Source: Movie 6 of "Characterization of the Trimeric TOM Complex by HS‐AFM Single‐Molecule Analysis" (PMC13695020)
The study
The authors purify the TOM complex, the protein entry gate of the mitochondrial outer membrane, from overexpressing budding yeast in detergent (GDN), and image single particles by HS-AFM to study their organization and their behaviour with a substrate.

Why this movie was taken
It belongs to the substrate experiment. TOM particles lie on APTES-coated mica in buffer at room temperature, with the cytosolic side expected to face the tip. During observation, pSu9-DHFR (a Neurospora mitochondrial presequence fused to dihydrofolate reductase) was added to the chamber; when relative to the clock is not stated. There is no fluorescence: colour is height, from black (0) to white (10 nm). Single panel, no labels on particles. The paper gives about 8.4 frames per second and a 60 × 60 nm scan for the related figure; the printed clock runs 0.0 to 31.8 s. Scale bar 20 nm. The tip taps the sample line by line, so horizontal streaks can be scanning effects.

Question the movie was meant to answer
How do substrate particles and TOM particles behave relative to each other over time?

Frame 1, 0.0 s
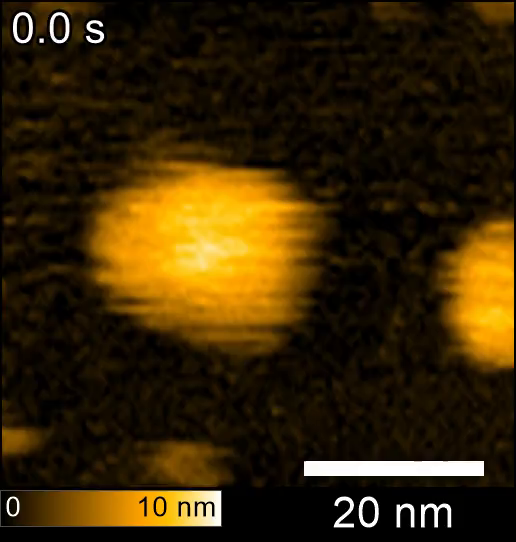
The TOM complex is the gate through which nearly all nuclear-encoded mitochondrial proteins cross the outer membrane. Its channel is the β-barrel Tom40. Tom22 tethers the barrels together, the small subunits Tom5, Tom6 and Tom7 stabilise them, and Tom20 and Tom70 act as more loosely attached receptors. In mitochondria, Tom20 and Tom22 recognise a presequence's amphipathic, positively charged helix and pass it to Tom40. The substrate pSu9-DHFR carries such a presequence on a compact DHFR domain. In this purified system there is no TIM23, membrane potential or import motor to drive complete import, so the experiment mainly probes encounter, binding and release.

At the start, one large particle, presumably TOM in its GDN belt, sits on the mica, roughly 26 by 22 nm and rising to about 9 nm near its centre, with lower shoulders. That footprint exceeds the roughly 13 nm long core dimer known from cryo-EM, but tip broadening and detergent enlarge it, so subunit number cannot be read from it, and no pores are resolved. A second tall particle is cut off by the scan edge. Much lower material, about 3–4 nm high, lies separately near the margins; it could be substrate, detergent or dissociated subunits. No small particle is clearly distinguishable on the large one, so its substrate occupancy is unknown.

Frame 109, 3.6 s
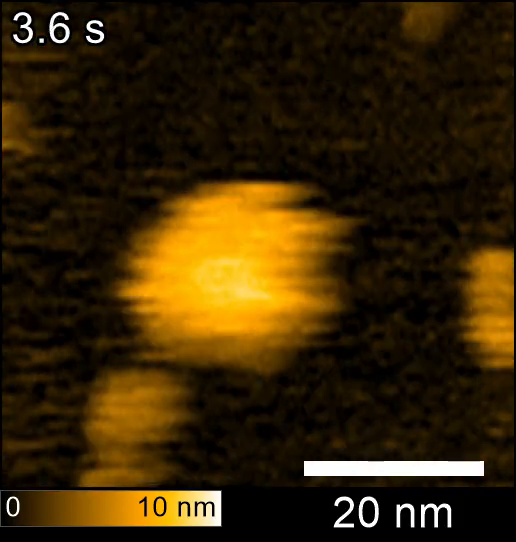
Small particles are now diffusing over the mica and repeatedly meeting the edge of the presumed TOM particle, and one stays there for about half a second without lasting capture. Ragged low material already touches TOM's left rim at 1.5 s. A particle then abuts the lower-left rim in every scan from 2.3 to 2.8 s while others lie nearby, and is gone by 2.9 s. At 3.0 s one sits just off the lower-right rim, and at 3.6 s one lies below, across a narrow gap. Between such contacts they move too far per scan for me to follow individuals.

At about 4 nm high and 9–11 nm wide, probably broadened by the tip, they fit a compact DHFR fold and make pSu9-DHFR more plausible than fixed debris, though a detached receptor or GDN micelle could look similar. Brief rim contact may be weak presequence binding, but chance collision or contact with the detergent belt would look the same.

The TOM particle keeps its overall size and high centre, so no disassembly is evident. It shifts about 3 nm together with its tall neighbour, which indicates drift rather than its own movement.

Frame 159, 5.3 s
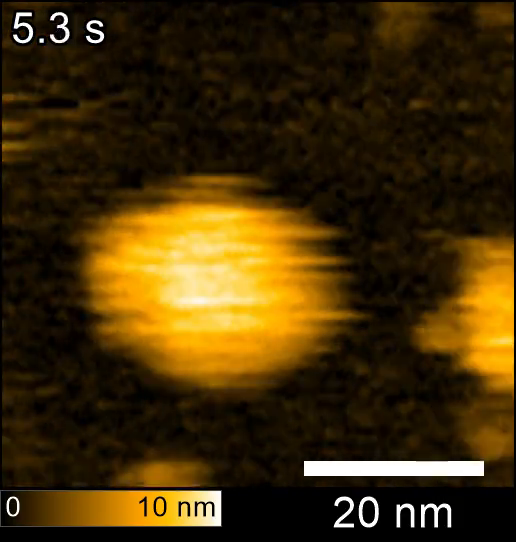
A small particle, plausibly pSu9-DHFR, makes another brief contact with the presumed TOM particle and probably leaves again. It is separate below TOM at 3.9–4.0 s, bridges to the lower-left rim at 4.1 s and touches farther round the left side at 4.2 s. At 4.4 s that rim is free and a similar particle lies well away, near the scan margin. If it is the same one, the contact lasted only one or two scans, 0.1–0.25 s. Streaky low material below TOM at 4.7 s meets its lower rim at 4.8 s and is not distinguishable there at 5.1 s, as if moving during the scan. Stable capture is still not shown.

Low material also lies beside the neighbouring tall particle from 4.7 s, and at 5.3 s a low lobe abuts its TOM-facing side. Small particles therefore encounter both large ones.

TOM's centre now reads near 10 nm and its outline is about 30 nm wide. Substrate settling on top or flexing of the complex could raise it, but the neighbour brightens at the same time, making a shared change in tip or tapping conditions more likely. No subunit loss is evident.

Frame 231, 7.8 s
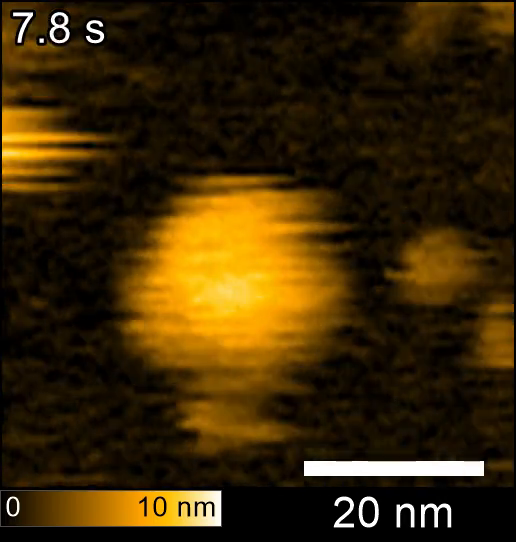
Small particles, plausibly pSu9-DHFR, now touch the presumed TOM complex on several sides in quick succession, as well as visiting the gap between the two large particles. The low lobe on the neighbour at 5.3 s is gone by 5.7 s. In the gap, low material abuts the neighbour at 6.2–6.3 s and again at 6.9 s. At TOM, a small lobe appears on the upper-right rim at 6.6 s, another on the lower-right rim at 7.0 s, and low material lies against the lower rim at 7.1 s. None of these stays in place for more than a scan or two. Such brief contacts fit weak, reversible encounters, but also diffusion over mica without specific binding.

At 7.5 s two low particles lie just off TOM's lower right, and from 7.6 to 7.8 s a lobe of similar height touches its lower rim. An arriving visitor is therefore more likely than a loosened part of the complex. Another particle, about 9 nm wide and 3–4 nm high, stands clear of both large ones at 7.8 s.

TOM's centre drops to about 8–9 nm and its outline narrows to roughly 26 nm, close to its starting size. This argues against lasting substrate loading at 5.3 s. The neighbour's partial exit follows a shared drift of about 2 nm, so it is not evidence of disassembly.

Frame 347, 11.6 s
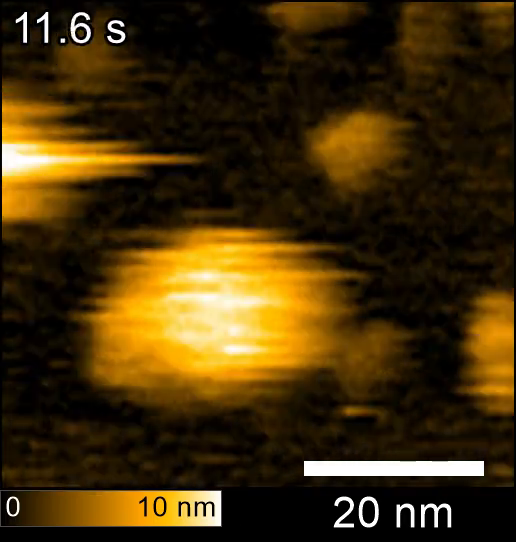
A small particle, plausibly pSu9-DHFR, approaches the presumed TOM complex and lingers beside it longer than any earlier visitor. The lower lobe of 7.8 s becomes a rounded particle at 7.9 s and lies clear of TOM by 8.1 s while TOM keeps its bulk, so it was a mobile visitor and not a lost subunit. Low material touches the upper-right rim at 8.6–8.8 s.

The longer visit begins with a particle a few nanometres below TOM at 10.0 s. It stands off the lower right at 10.2 s, touches that rim at 10.3 s and is beside it in almost every scan to 11.6 s. The apparent gap at 11.5 s accompanies a baseline drop that also clips TOM's edge. It sits slightly farther out and around TOM's side by the end, suggesting loose, shifting association. Presequence binding could hold it, but so could detergent or mica adhesion: another small particle has rested on bare mica above and to the right of TOM since 10.3 s.

A second tall particle has come into view on TOM's other side; it is "the neighbour" from here on. TOM's centre flickers near 10 nm as it also brightens, so substrate loading or opening cannot be inferred.

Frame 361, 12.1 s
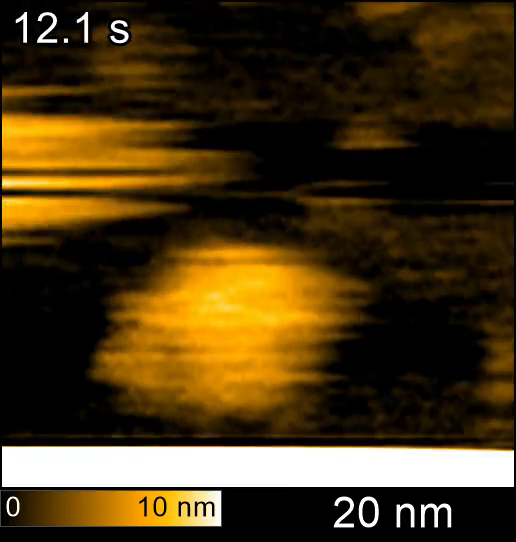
The small particle beside the presumed TOM complex stays in contact until about 11.9 s, roughly 1.6 s after a lobe first appeared at that rim, if it is the same one. By 12.0 s low, patchy material lies several nanometres farther out, with a dark gap between it and TOM, and at 12.1 s none is distinguishable there. This suggests release of a weakly held visitor, plausibly pSu9-DHFR, but does not prove it: from 12.0 s a scan-wide height disturbance pushes the mica level around TOM below the display floor and could hide a low particle.

The free particle above and to the right of TOM is still on the bare mica at 11.9 s, where one has been seen in every scan since 10.3 s. It has thus paused there about as long as the other stayed at TOM's rim, without touching TOM. Lingering alone is therefore weak evidence for presequence recognition.

TOM keeps its bulk. Its apparent drop to about 7–8 nm coincides with the disturbance, so neither flattening nor subunit loss can be inferred.

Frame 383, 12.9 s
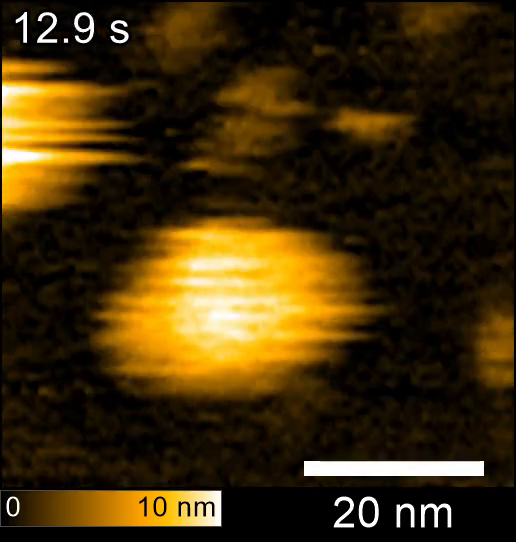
The visitor beside the presumed TOM complex has probably gone: once the height disturbance clears at about 12.5 s, the mica beyond TOM's lower-right rim is readable and no lobe is distinguishable there. This strengthens the case for release, although a merger with TOM's outline remains possible.

Small particles, plausibly pSu9-DHFR, stay mobile nearby without clear capture. The one resting on the mica above and to the right of TOM, about 10 nm wide, is there again from 12.3 to 12.7 s. By 12.9 s only a thin slice remains at that spot, as if it moved while being scanned. If it is the particle first seen there at 10.3 s, it paused on bare mica for about 2.4 s, longer than the 1.6 s contact at TOM's rim. Another appears between TOM and its neighbour from 12.5 s and changes position and shape, becoming scattered patches by 12.9 s. Whether one or several particles make those patches is unclear.

TOM's centre returns to about 10 nm, dips at 12.7 s as the surrounding baseline falls again, then recovers. This coupling argues against flattening, substrate loading or subunit loss. TOM and its neighbour drift together by a few nanometres.

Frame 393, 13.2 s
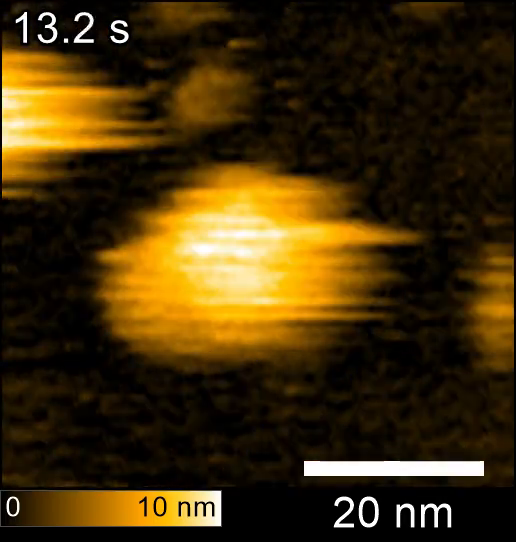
A small particle, plausibly pSu9-DHFR, briefly associates with the neighbouring complex rather than with the presumed TOM particle. The patches in the gap at 12.9 s give way by 13.0 s to a low lobe against the neighbour's TOM-facing side. It is still there at 13.1 s, and by 13.2 s it is a round particle, about 9 nm wide and 3 nm high, barely separated from the neighbour. That fits one mobile particle pausing at a rim, though I cannot establish its identity across these moments.

Other low material, fragmented at 13.0 s above and to the right of TOM, is gone by 13.2 s, when the mica there is readable. It probably diffused away, but merging with TOM cannot be excluded.

TOM shifts bodily by about 4–5 nm toward the neighbour's level, its near and far rims moving together, while the neighbour moves only about 2 nm the same way. Its outline barely changes, so this is drift with perhaps some sliding or tip pushing, not an added visitor or an extending part. TOM keeps its bulk.

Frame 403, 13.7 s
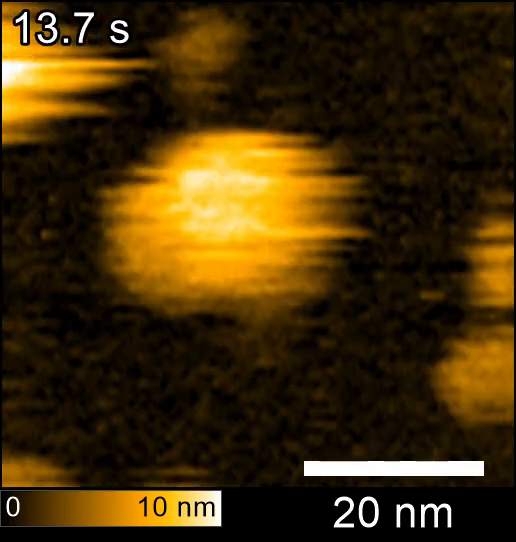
The small particle between the two large complexes, plausibly pSu9-DHFR, hovers beside the neighbour without lasting attachment. It stands clear as a 9–10 nm disc about 3 nm farther out at 13.4 s, is ragged at 13.5 s, and by 13.7 s lies near the neighbour again. All particles drift together by roughly 5 nm, so most of its displacement is not its own diffusion. Pausing on mica explains this as well as weak binding.

A second mobile particle appears below and to the right of TOM. It leaves a diagonal broken trace close to TOM's rim at 13.5 s, as if moving during the scan, and by 13.7 s a round particle about 5 nm high sits near the far edge. If these are the same particle, it passed TOM or left it. TOM's right margin shortens by a few nanometres, which would suit a merged visitor leaving, but that side is streaky and no detachment is seen.

TOM keeps its bulk; its slightly lower centre accompanies a dimmer neighbour.

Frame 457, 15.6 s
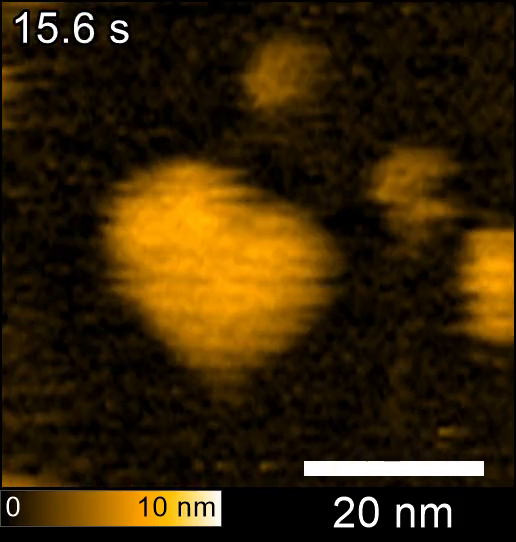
The presumed TOM complex changes shape while small particles, plausibly pSu9-DHFR, roam around it uncaptured. A low lobe at TOM's lower rim is clear from 14.3 s and still there at 15.4 s. By 15.6 s the complex tapers toward that side, is about 25 nm long, and its high centre has flattened to about 7 nm. The lobe could be bound substrate, a flexible subunit or loosened detergent. The flattening is seen from 15.4 s, just after a scan-wide disturbance at 15.2 s, and the neighbour nearly disappears at the scan edge at the same time. A changed tip or force, or the tip turning or pressing TOM, is therefore as likely as a conformational change. No fragment is seen leaving.

A small particle touches TOM's upper-right rim at 14.0 s and lies just off its right side at 14.2 s. From 14.3 to 15.3 s one sits in the gap between TOM and the taller particle at the far edge, touching neither lastingly, and at 15.6 s a ragged one lies beyond TOM's upper right. If these are one particle, it met TOM for a single scan and then wandered close by for over a second. Another above TOM leaves a zigzag trace at 15.0 s, consistent with movement during scanning.

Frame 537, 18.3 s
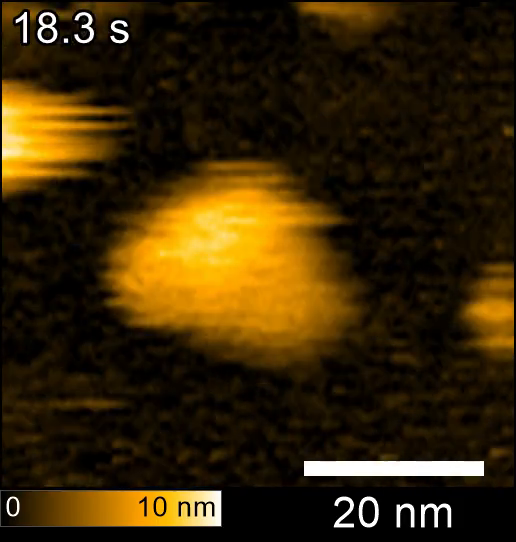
A small particle, plausibly pSu9-DHFR, comes close to the presumed TOM complex and moves away again without clear binding. At 15.9 s it lies only about 2 nm from TOM's upper-right rim, and at 16.0 s it is drawn out toward that rim, as if moving during the scan. At 16.2 and 16.3 s it stands progressively farther off, by roughly 5 nm per scan, and at 16.4 s it is no longer in view there. The slightly broader rim at 16.4 s is therefore not a merged visitor. Another low particle lies above TOM at 16.9 s. By 18.3 s the mica close around TOM has no clear visitor.

TOM's tapered lower end has already shortened at 15.9 s, so the earlier shape was temporary. Its crest reads near 10 nm at 16.9 s, drops at 17.2 s and recovers by 17.9 s, leaving a lower shoulder by 18.3 s. The far-edge particle does not clearly follow these swings, so flexing or rocking of TOM is possible, though tip effects remain.

The neighbour returns, reaching about 14 nm into view by 18.3 s, while TOM barely shifts sideways. It therefore probably slides on mica, perhaps pushed by the tip, rather than only sharing drift.

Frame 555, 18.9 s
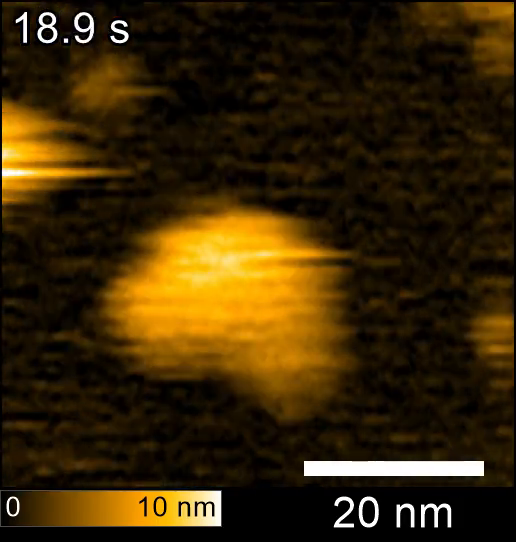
The presumed TOM complex now shows a lower, protruding lobe, which persists while the main body stays high. The low shoulder seen at 18.3 s becomes set off by a notch in TOM's lower margin by 18.6 s, and at 18.9 s it remains attached, about 4–5 nm high beside a crest near 10 nm. That height would suit a bound pSu9-DHFR, but no particle is seen arriving there, so a flexible part of TOM or displaced detergent is equally plausible. The lobe outlasts a brief baseline dip at 18.5 s, making that dip an unlikely cause. It has not separated, so neither release nor subunit loss is shown.

A small particle about 8 nm wide and 3 nm high comes into view above the neighbour and stays there from 18.6 to 18.9 s without clear contact, another pause on bare mica. All particles shift the same way, TOM by about 5 nm and the others by 2–3 nm, so drift explains most of the movement, with some sliding or tip pushing possible.

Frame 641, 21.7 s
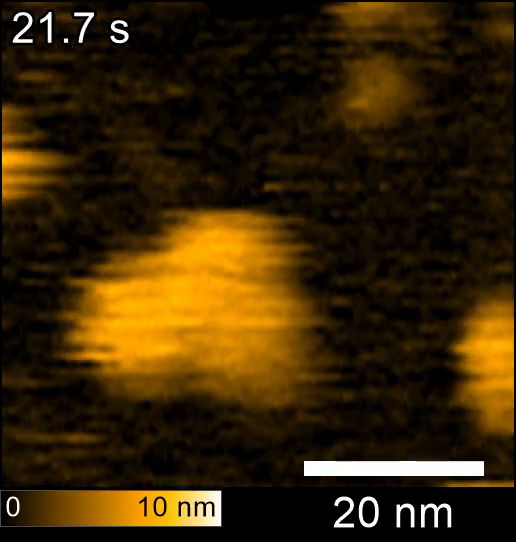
The presumed TOM complex settles into a lower, three-cornered shape without visibly losing a piece. The protruding lobe is less distinct at 19.3–19.5 s but stands out again at 19.6–19.7 s, so it was never released. From 20.3 to 21.7 s a higher lower-left corner sits beside a low lower-right sector, in the place the lobe occupied, which suggests turning, rocking or internal flexing on mica. Yeast TOM trimers are reported in other work [PMC7522991], but three corners here cannot be read as three Tom40 units. The crest's fall from about 10 to 7–8 nm by 19.8 s coincides with dimming of the neighbour, so a tip or force change may explain it.

Small particles, plausibly pSu9-DHFR, still meet TOM only briefly. One lies just off the upper-right rim at 19.2 s, and at 19.6 s that rim bears a low bump, gone in the next scan, when broken low material lies well away on that side. Another stays above the neighbour until about 20.7 s without contact, a pause on bare mica of about 2 s. A third, clear at 21.3 s, lies roughly 13 nm farther away by 21.7 s if it is the same one. Stable capture remains unsupported.

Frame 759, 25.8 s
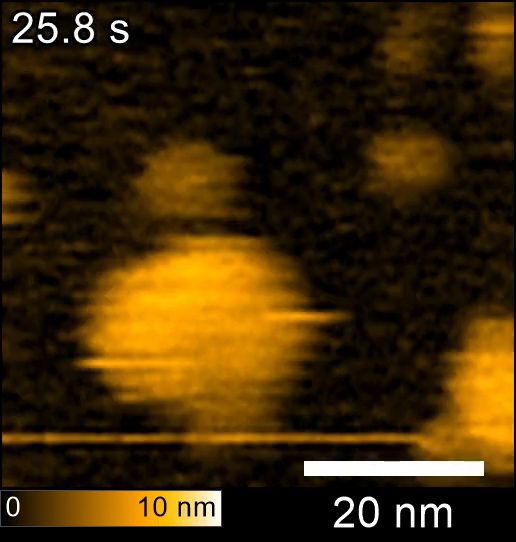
Small particles, plausibly pSu9-DHFR, now crowd one side of the presumed TOM complex, its most sustained run of contacts so far, though still without lasting capture. One lies a few nanometres off TOM's right side at 22.4 s and touches the upper-right rim by 22.8 s. At 23.1 s one touches while a second sits just outside it. After a clear scan at 23.3 s, contact resumes, and at 24.0 s two separate particles lie side by side along the upper rim. At 24.2 s three low bodies are grouped there. Broken, merged material covers that rim from 24.4 to 24.8 s, and two particles are distinct again at 24.9 s. By 25.4 s the rim is free, and at 25.8 s one particle stands about 2 nm clear and another is well away.

Contact on this side thus recurs for about 2.5 s, but with up to three visitors it is exchange rather than one bound molecule. A presequence-binding patch could favour it, as could sticky detergent or mica.

TOM rounds up again without evident loss, so the three-cornered shape was temporary. Its low lower lobe persists, shifting toward the bottom centre, which fits a flexible or rocking complex, though bound substrate remains possible.

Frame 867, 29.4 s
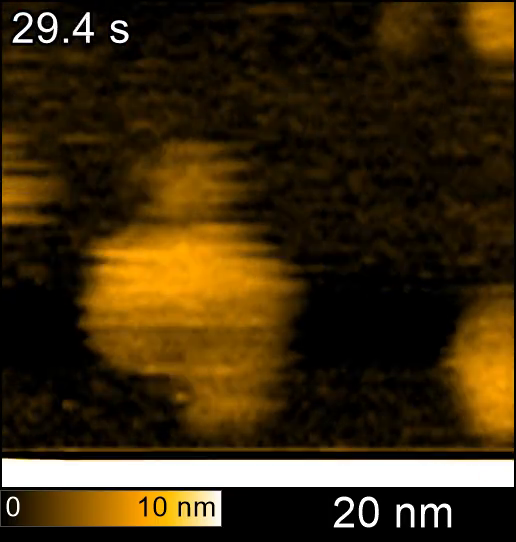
A small particle, plausibly pSu9-DHFR, touches the presumed TOM complex, parts from it and touches again. The visitor above TOM closes on the upper-left rim at 26.2 s and stays joined to it until about 27.2 s. The connection thins at 27.3–27.4 s, a narrow gap opens at 27.6 s, and from 27.7 s it abuts the top in every scan to 29.4 s. If it is one particle, this is reversible association, with contacts of about 1 s and now 1.7 s; weak presequence binding fits, as does detergent or mica adhesion. Another touches TOM's lower right at 26.4 s and is gone from there by 26.5 s. A third rests on the mica from 25.8 to about 28.9 s without touching TOM. Small particles can thus hold their place for about 3 s with no complex to hold them.

TOM's lower lobe, about 10 nm wide and 4 nm high, persists throughout, outlasting these visitors. Its size matches theirs, so more firmly held substrate is possible, but its arrival was never seen and a flexible part of TOM remains as likely.

TOM narrows toward the visitor at 28.2 s and is rounder by 28.8 s, suggesting rocking or flexing. The dimming of its lower half at 29.4 s coincides with a baseline drop, so it does not show collapse.

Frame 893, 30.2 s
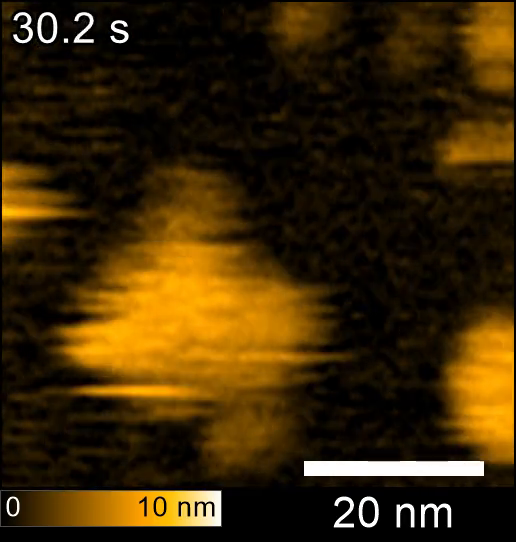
The presumed TOM complex now keeps one small particle, plausibly pSu9-DHFR, at its upper rim throughout. Counting from 27.7 s, and if it is the same particle, this contact has reached about 2.5 s, the longest unbroken one so far. Both move together during a shared drift of about 3 nm, but such drift carries everything on the mica and does not show that they are attached. Weak presequence binding fits; so does adhesion to detergent, or resting on mica beside TOM.

The lower lobe becomes a more distinct, round body, about 10 nm wide and 3–4 nm high. Joined broadly to TOM at 29.8 s, it hangs by a thinner connection from 30.0 s, and by 30.2 s it has shifted about 2 nm sideways relative to the drift. This suggests a loosely tethered substrate or a flexible TOM part, but it has not clearly separated.

TOM's lower half regains height as the baseline recovers at 30.0 s, confirming that it had not collapsed. Its broader, triangular outline at 30.2 s could reflect flexing or rocking, though streaks there make tip disturbance equally likely.

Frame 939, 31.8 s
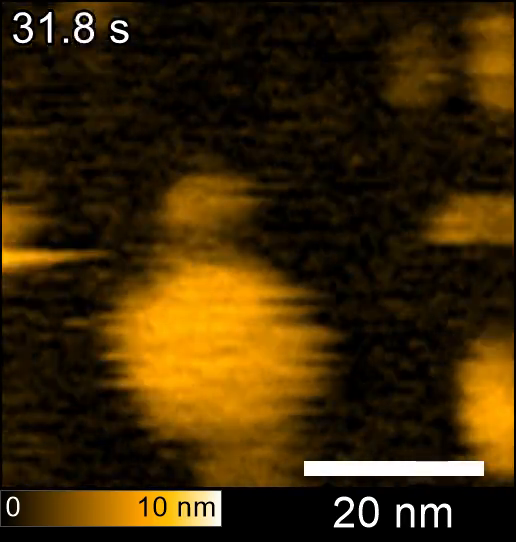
The presumed TOM complex parts from its upper visitor, plausibly pSu9-DHFR, and then meets it again. The connection thins at 30.4–30.6 s, is restored at 30.8–31.0 s, and then breaks. If this is one particle and the thinning is not a real break, it stayed at the rim for about 3.3 s, from 27.7 to 31.0 s. A gap of a few nanometres opens at 31.1 s and persists at 31.4 s. At 31.5 s TOM's upper side reaches about 5 nm farther and meets the visitor, which barely moves. They are narrowly apart again at 31.6 s, and only a faint, low connection is present at 31.8 s. Reversible substrate binding fits, and a thin presequence tether could be invisible. A visitor resting on mica beside a rocking or flexing complex fits equally well, because at 31.5 s it is TOM that closes the gap.

TOM changes from notched to oval, peaked and then round without losing a visible piece. Streaks at 31.5 s leave tip pushing possible. Its lower lobe persists, now partly cut by the scan edge.

The movie thus ends with repeated, reversible encounters and no demonstrated import or disassembly.

